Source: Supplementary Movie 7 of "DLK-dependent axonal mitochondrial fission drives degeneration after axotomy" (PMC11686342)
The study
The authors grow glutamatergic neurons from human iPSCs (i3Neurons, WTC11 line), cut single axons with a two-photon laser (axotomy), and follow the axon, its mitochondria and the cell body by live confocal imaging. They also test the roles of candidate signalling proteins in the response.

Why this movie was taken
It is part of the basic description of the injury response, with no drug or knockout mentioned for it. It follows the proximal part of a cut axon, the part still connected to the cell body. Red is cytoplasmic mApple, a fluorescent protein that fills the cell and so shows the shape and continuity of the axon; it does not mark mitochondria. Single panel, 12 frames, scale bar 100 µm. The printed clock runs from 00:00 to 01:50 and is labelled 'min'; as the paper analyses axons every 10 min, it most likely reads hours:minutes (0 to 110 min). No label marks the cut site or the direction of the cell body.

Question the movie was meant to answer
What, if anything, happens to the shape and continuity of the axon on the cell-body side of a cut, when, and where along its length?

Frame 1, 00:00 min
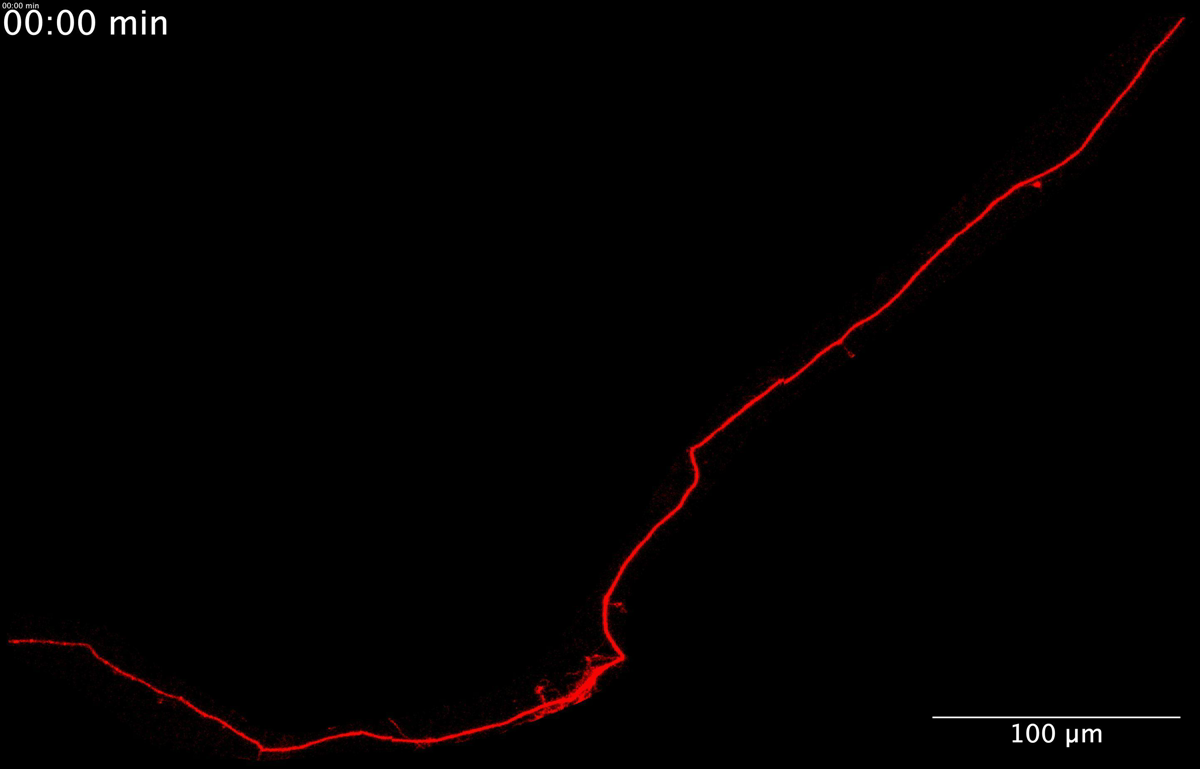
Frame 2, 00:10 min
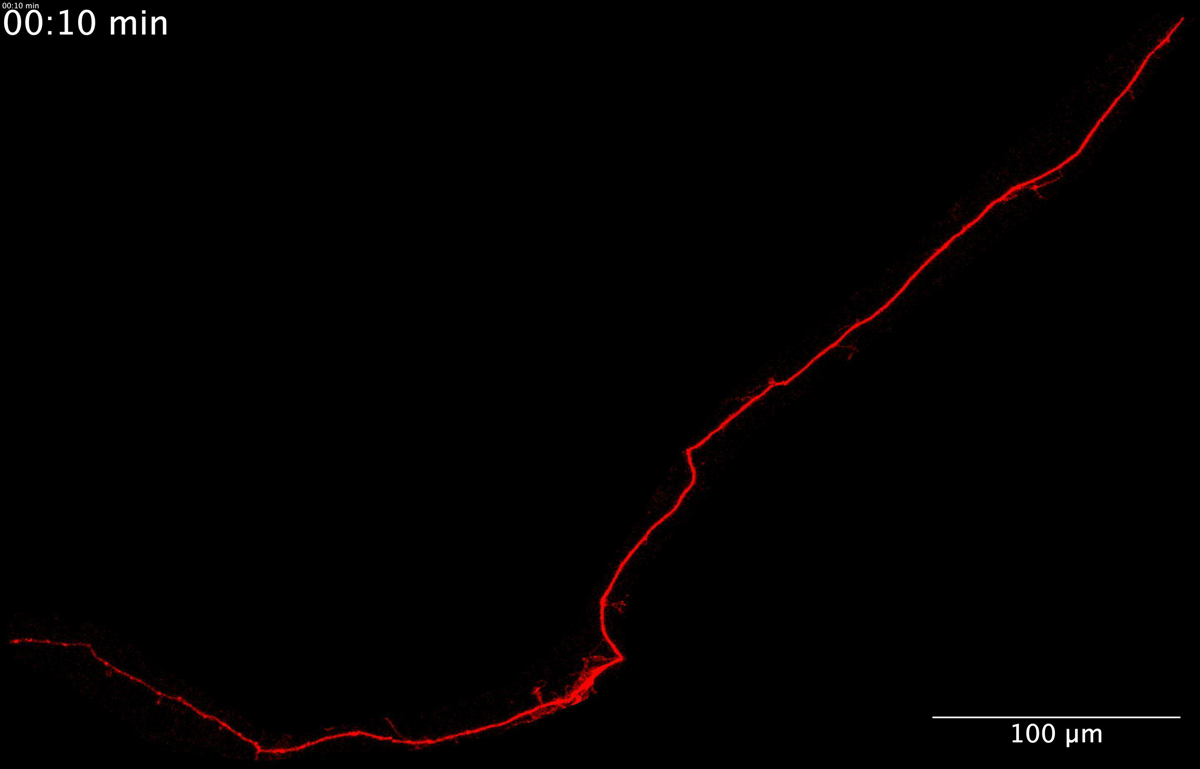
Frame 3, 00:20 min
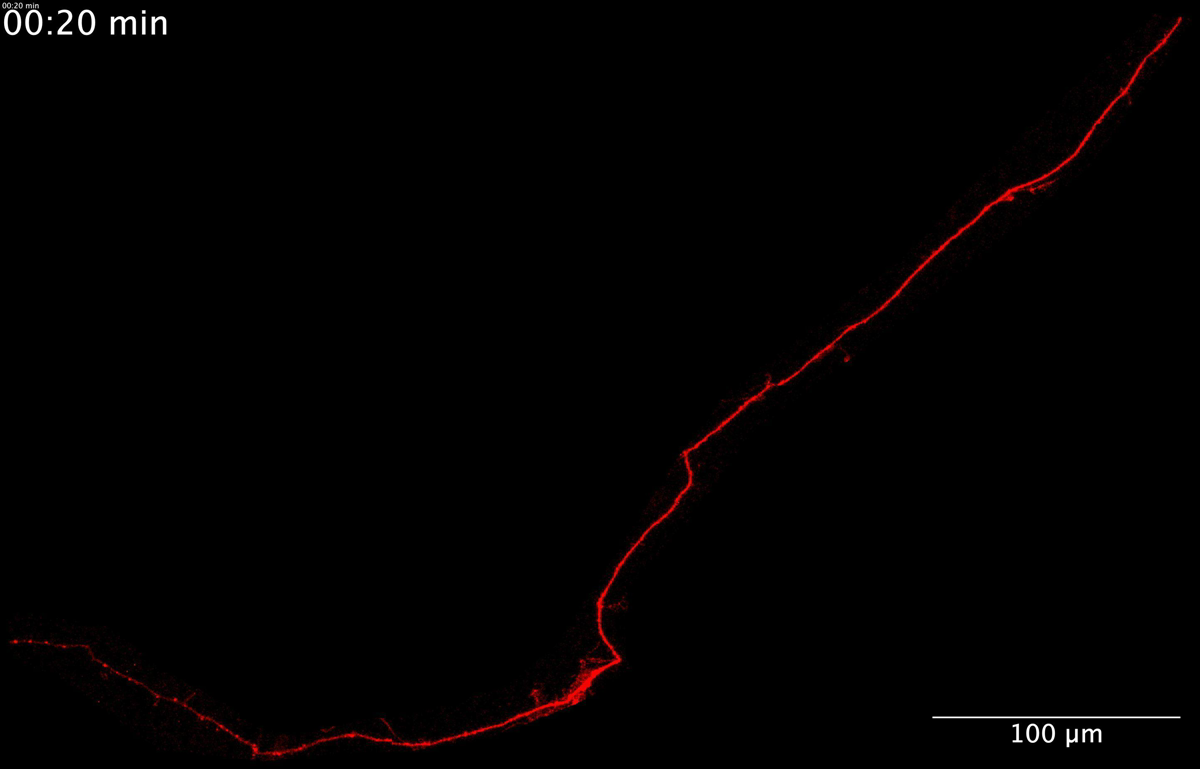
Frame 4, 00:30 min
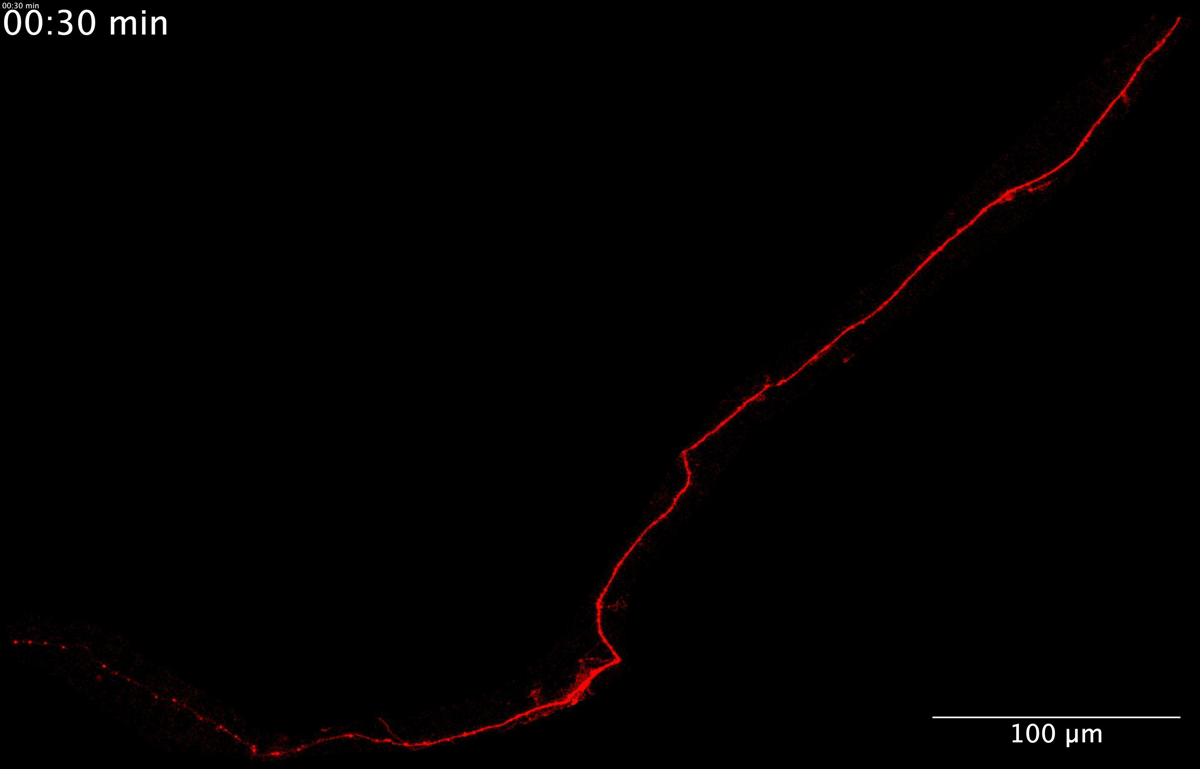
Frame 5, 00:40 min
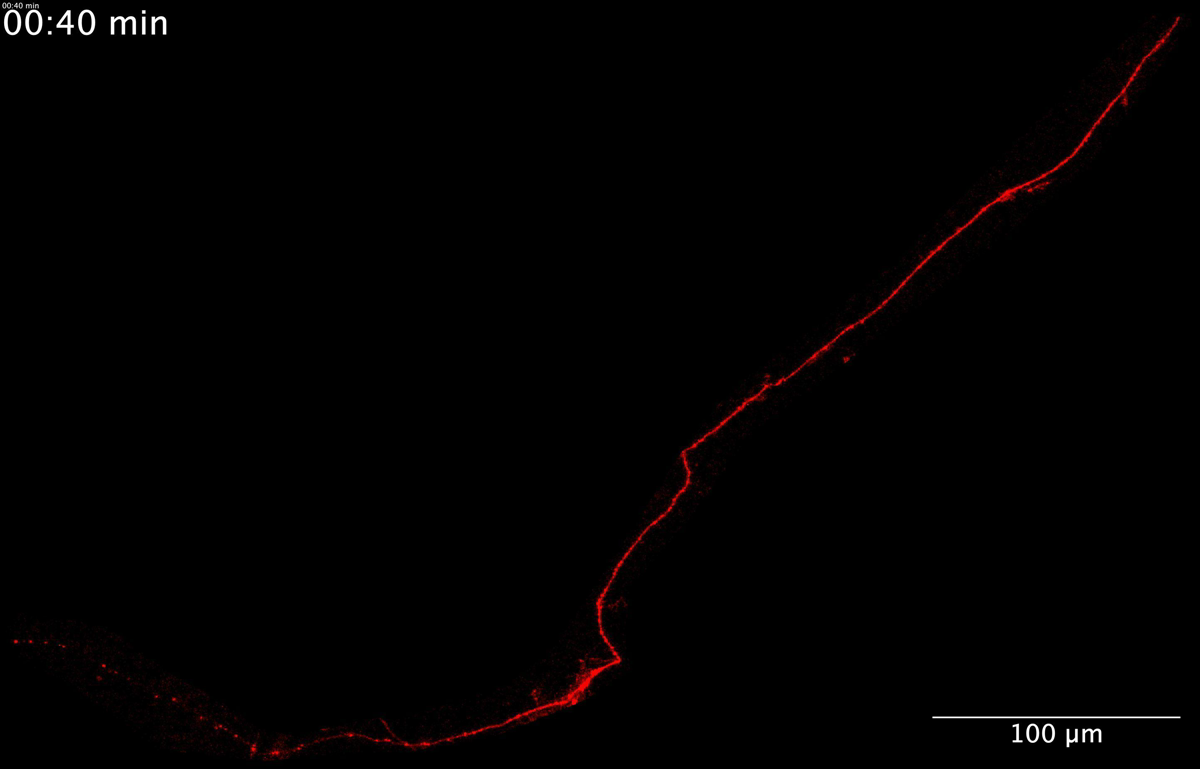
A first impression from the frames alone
The proximal axon empties in two phases separated by a lull, not as one constant-speed wave. mApple leaves the thin end in about 30 min and creeps past its bend by 00:50 to 01:00. The thicker shaft then holds nearly steady until about 01:10. From 01:20 a long stretch on both sides of the veil loses half its signal within roughly 10 to 20 min. A single diffusing or leaking front should slow smoothly and should not pause and then take several hundred micrometres almost together. Inference: an early signal may arm the whole axon quickly, with each region then failing after its own delay set by volume, adhesion, calcium buffering or NAD/ATP reserve. Alternatively, the late phase may be a separate event such as cell-body failure or imaging stress. The background gives no reason for a pause.

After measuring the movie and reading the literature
Cut axon empties unevenly toward the cell body
In the one cut human axon filmed, the fluorescent cytoplasm is lost first near the cut, the loss is then held up around a branched swelling, and it later runs on toward the presumed cell body; whether other axons do this, and why, is untested.

First, what could not be tested. This is one axon at 10-minute sampling in display-scaled pixels, with no uncut control and no second two-hour mApple movie. Cause is therefore untested.

I straightened the axon (651 µm) and measured mApple along it. Movie 6 is the mitochondrial channel of the same axon on the same clock.

The cut side empties first: the thin 15-175 µm zone is at 0.25 by 30 min. The thick shaft is not steady, as the first reader wrote; it loses about 45% by 60 min. Then comes a lull, at about 50-80 min, and then a halving between 90 and 110 min. In 16 of 17 shaft bins the middle interval is the slowest. The late drop is unlikely to be focus: mitochondria keep their brightness. Off-axon red objects are weaker controls: 5 of 8 outside the veil dim by 15-31%, while the shaft falls by a median 57%.

Is it more than one wave? At the 40% level, crossing the branched swelling takes 45 min; a constant-speed front with realistic correlated noise gives 1.5-39 min (p=0.007). The 30 and 35% levels agree, and gap measurements mostly do. The 50% level does not (p=0.43), probably because early dimming sets it. The faster run beyond the swelling is borderline (p about 0.05-0.09). My earlier test, with independent noise, gave too narrow a range. The late loss is not simultaneous. It travels from 78 to about 105 min over 380 µm, away from the presumed cut, at 15-23 µm/min. This argues against cell-body failure and a synchronous collapse. Bleaching or light damage may add to the early dimming and are not excluded.

An early signal that outruns local failure is supported: mitochondria are fragmented to about 500 µm by 20 min, yet the cytoplasm there fails at 90-110 min. The delay lengthens with distance, so a fixed clock from fission does not fit. Calibre does not significantly predict delay. NAD, ATP, calcium and adhesion were not measured.

The paper already states the fast fission wave and slower degeneration wave, and Fig. 1l plots late failure at 400-500 µm. Its mean 200-300 µm curve (n=14) rises smoothly, which speaks against a stall shared by all axons. Block of retrograde degeneration at branch points is known in mouse spinal cord.

Conclusion: the lull is real in this axon; 'steady' and 'together' are wrong; the hold-up at the swelling is a modest, threshold-dependent lead from one axon. Kymographs of many axons, with and without swellings, beside uncut axons given the same light, would decide it.

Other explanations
1) One constant-speed wave plus global dimming. FOR: half-loss correlates with distance (r 0.87-0.94, overall 5-7 µm/min); at the 50% level the swelling step is ordinary (p=0.43). AGAINST: 30-40% levels p=0.001-0.007; stalled model BIC -1853 vs -1770, though correlated residuals inflate BIC gaps. About 0.25.
2) Passive diffusion from the open end. FOR: D=16 µm2/s with decay fits nearly as well as constant speed (BIC -1787). AGAINST: it predicts 0.35 at the far shaft at 01:50 (seen 0.26) and no acceleration. About 0.05 as sole cause.
3) Focus or laser drop. FOR: 5 of 8 off-axon objects dim by 15-31% at the end. AGAINST: mitochondria in the same axon stay bright, and the shaft falls by a median 57%. About 0.05.
4) Bleaching or phototoxicity. FOR: the far shaft loses 35-45% early; no uncut control exists. AGAINST for the late part: it accelerates and travels. Not excluded as a contributor, about 0.15.
5) Cell-body failure. AGAINST: the far end, presumed nearer the soma, fails last; in Movie 8, another cell, the soma loses mApple at 6-7 h. Orientation is inferred from mitochondria already fragmented at the left end. About 0.03.
6) Synchronous late collapse. AGAINST: position gradient r=0.79-0.95, worst BIC of the fitted models.

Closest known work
PMC11686342 (source, opened): nearest for the wave itself; reports the slower retrograde wave and plots late far-segment failure. Left over: within-axon unevenness at a swelling.
PMC6588497 (review, passages opened): nearest for the hold-up; after laser injury in mouse spinal cord, retrograde degeneration is 'typically blocked' at a bifurcation. Differs: permanent block in vivo with an intact sister branch, versus a temporary delay in a human cultured axon.
PMC549193 (passages opened): single-axon Wallerian wave after a latency, at least 24 mm/h; distal stump and over 15-fold faster than here.
PMC3780720 (passages opened): lag, fragmentation, clearance phases in zebrafish, detached axon.
PMC5109185 (passages opened): acute axonal degeneration within 500 µm over hours; no front kinetics in passages read.
PMC9915495 (preprint, passages opened): same sentence as the source.
PMC5015069 (abstract opening only): mitochondrial dynamics and retrograde spread of axonal insults.
New, if it repeats: a temporary stall and restart of the front within one human axon (1 of 1 seen).

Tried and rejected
Constant-speed, synchronous and diffusion models; calibre; focus and background; residual puncta (sampling between mitochondria; mApple-mito correlation still 0.77-0.79 in frame 12). My first synthetic test assumed independent noise and overstated the certainty; the block-resampled test widened the null, left 30-40% levels significant, removed the 50% level, and made the faster second step borderline. Model residual rms is 0.06-0.09, so the early dimming is imperfectly modelled. No peer-review or uncut-axon evidence could be obtained.

